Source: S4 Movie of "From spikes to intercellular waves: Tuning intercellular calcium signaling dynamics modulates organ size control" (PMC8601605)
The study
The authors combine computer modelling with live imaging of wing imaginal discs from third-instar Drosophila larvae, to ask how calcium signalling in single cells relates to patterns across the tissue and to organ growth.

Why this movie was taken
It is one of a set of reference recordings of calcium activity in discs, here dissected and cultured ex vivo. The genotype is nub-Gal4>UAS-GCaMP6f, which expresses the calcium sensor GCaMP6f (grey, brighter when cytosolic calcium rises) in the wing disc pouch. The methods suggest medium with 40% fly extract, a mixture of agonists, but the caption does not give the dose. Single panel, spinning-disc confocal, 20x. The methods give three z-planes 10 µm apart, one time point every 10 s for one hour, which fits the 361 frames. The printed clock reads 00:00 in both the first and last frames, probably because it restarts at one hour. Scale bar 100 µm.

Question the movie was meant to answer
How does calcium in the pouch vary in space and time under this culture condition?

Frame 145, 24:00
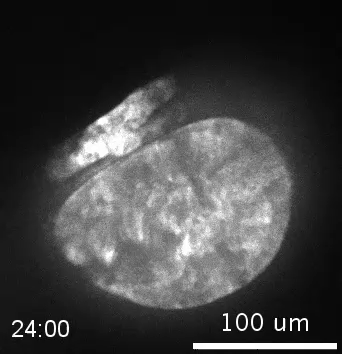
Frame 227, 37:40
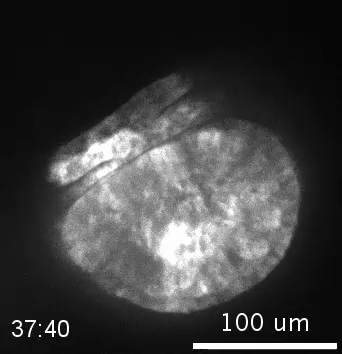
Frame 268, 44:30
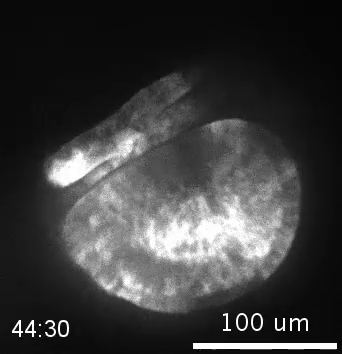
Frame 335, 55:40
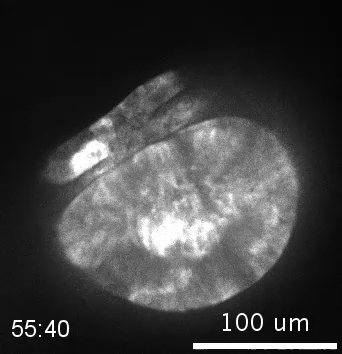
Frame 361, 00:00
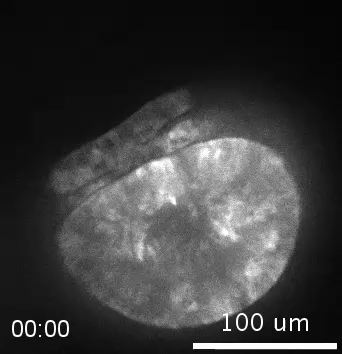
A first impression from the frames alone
Late waves may circulate round the pouch (centre, broad end, strip-side margin, centre) as one re-entrant or spiral wave. Seen: the order of activation repeats. Centre and lower margin are high at 49:40, the broad end at 51:20, the strip-side margin at 53:00 with the centre dark, the centre again at 54:50-55:40, the broad end at 58:10, and the strip-side margin at 00:00 with a dark central hole. The preceding cycle has a similar order (centre 43:40, broad end 44:10-44:30, strip-side 45:00-46:00, centre about 48:10). Inference: activity the notes read as starting at changing sites could be one wave returning through recovered cells, with its period set by circuit length and refractoriness instead of a pacemaker. The nearly one-minute stall at 53:30 and the fast spread at 43:40 argue for caution. Excitable sheets are known to support re-entry; this movie does not yet prove it.

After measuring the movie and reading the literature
Calcium order looks circular, but circuit is broken
Late in this recording the calcium flashes light the parts of one fly wing disc in a roughly circular order, but in both laps that could be checked the wave stops short of the same sector and a fresh spot starts the next leg, so it is not shown to be one wave going round; two other discs filmed for the paper show a more orderly rotation for about two turns.

The claim needs a continuous front round the slit, and that test came out against it. The decisive tests, separate z-planes and sector ablation, cannot be run on this movie.

In this disc, probably in a high dose of fly extract, calcium rises about every six to seven minutes in each part of the pouch. The first reader saw the parts light up in a circular order and asked whether one wave was returning through recovered cells.

The order is real in three of three late cycles: centre and lower margin, then lower right or broad end, then the strip side. A phase map shows a full turn round the slit for about 70 frames, covering the last two cycles and not the first. But surrogates with the same power spectrum give runs up to 78 frames at the 95th percentile, while a synthetic spiral is followed throughout. The outer ring advances 1.78 turns, the inner only 0.74.

The fronts do not join in two of two laps. The broad-end wave stalls; a detached spot lights at the strip-side margin at 315-316, and at the top rim at 353; the sector between fills backwards. The second lap is less safe because the tissue jumps at 343-347. In one interval the margin waits 46 frames and the centre 36; in the next both wait about 37. One return leg, margin to centre at 316-330, is continuous.

I infer two or more active regions of similar period. Whether they are pacemakers is untested. A hidden leg through the strip remains possible: it precedes the margin, but with inconstant timing.

Other discs do better. S18, with Gαq overexpression, rotates for 146 frames against a surrogate maximum of 90, with a net 2.3 turns; detached patches also appear in its path. S3 passes from spreading waves to rotation and back, with ring onsets advancing in near order for almost two turns, yet its duration is within surrogate range and one step jumps about ten frames. Net turns alone are weak evidence, since unselected stretches also span 0.9-2.2.

The paper shows these states as single-line kymographs, where rotation could not be seen (Figs 1, 2, 5), and I found no mention of it. Balaji and colleagues describe radial waves from recurring regions in the same organ. S4 does not demonstrate re-entry; S18 and S3 are the movies to pursue.

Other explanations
1. One in-plane re-entrant wave round the slit (the reader's reading), about 10%. For: +1 winding for about 70 frames. Against: broken front in 2 of 2 laps, backward filling, 0.74 turn on the inner ring, ordinary against surrogates.
2. Re-entry with an unseen leg through the strip or another plane, about 20%. For: the strip rises before the adjoining margin in cycles B (strip right 305, margin 316) and C (strip middle 336, margin 354-357), and the spot at 315-316 abuts the strip. Against: in cycle A strip middle 261, margin 271, strip right 274, so no fixed hand-over; no front is seen crossing the fold (line E). Needed test, separate z-planes, cannot be run on this single panel.
3. Artefact of drift, focus or display, about 5%. The jump at 343-347 weakens lap C; lap B has little drift. No repeated frames; saturation at most about 2% in sampled frames. Focus was not measured.

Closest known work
PMC5317010 (Balaji 2017; passages read) is nearest. Same: wing discs in fly extract, repeated calcium waves (5.1 per hour in the pouch), recurring start regions, refractory model. Differs: waves travel radially outward and follow similar paths; no spiral or rotating wave in the passages returned. Its movies were not seen. Left as new: possible rotation for about two turns in 2 discs of the present paper (S3, S18).
PMC4980486 (keyword search of its text): slow waves in wing discs; no match for spiral, rotat, re-ent, circular, refractory, annihilat.
Abstract only: PMC4445562 (butterfly pupal wing waves); PMC7070090 (re-entrant waves in cardiomyocyte rings). Spiral calcium waves in other IP3-driven systems are general knowledge, not checked here.

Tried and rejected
Registration without excluding overlay text locked to the scale bar and was discarded. Single regions suggested drifting periods (centre 36 then 32 frames, margin 45 then 41), but whole blocks differ only in the first interval. Winding alone was rejected as proof because surrogates give similar runs, though the code follows a synthetic spiral for all 211 frames. Net turn counts were rejected as proof because unselected stretches also span 0.9-2.2 turns. A strip-to-margin hand-over was not constant.

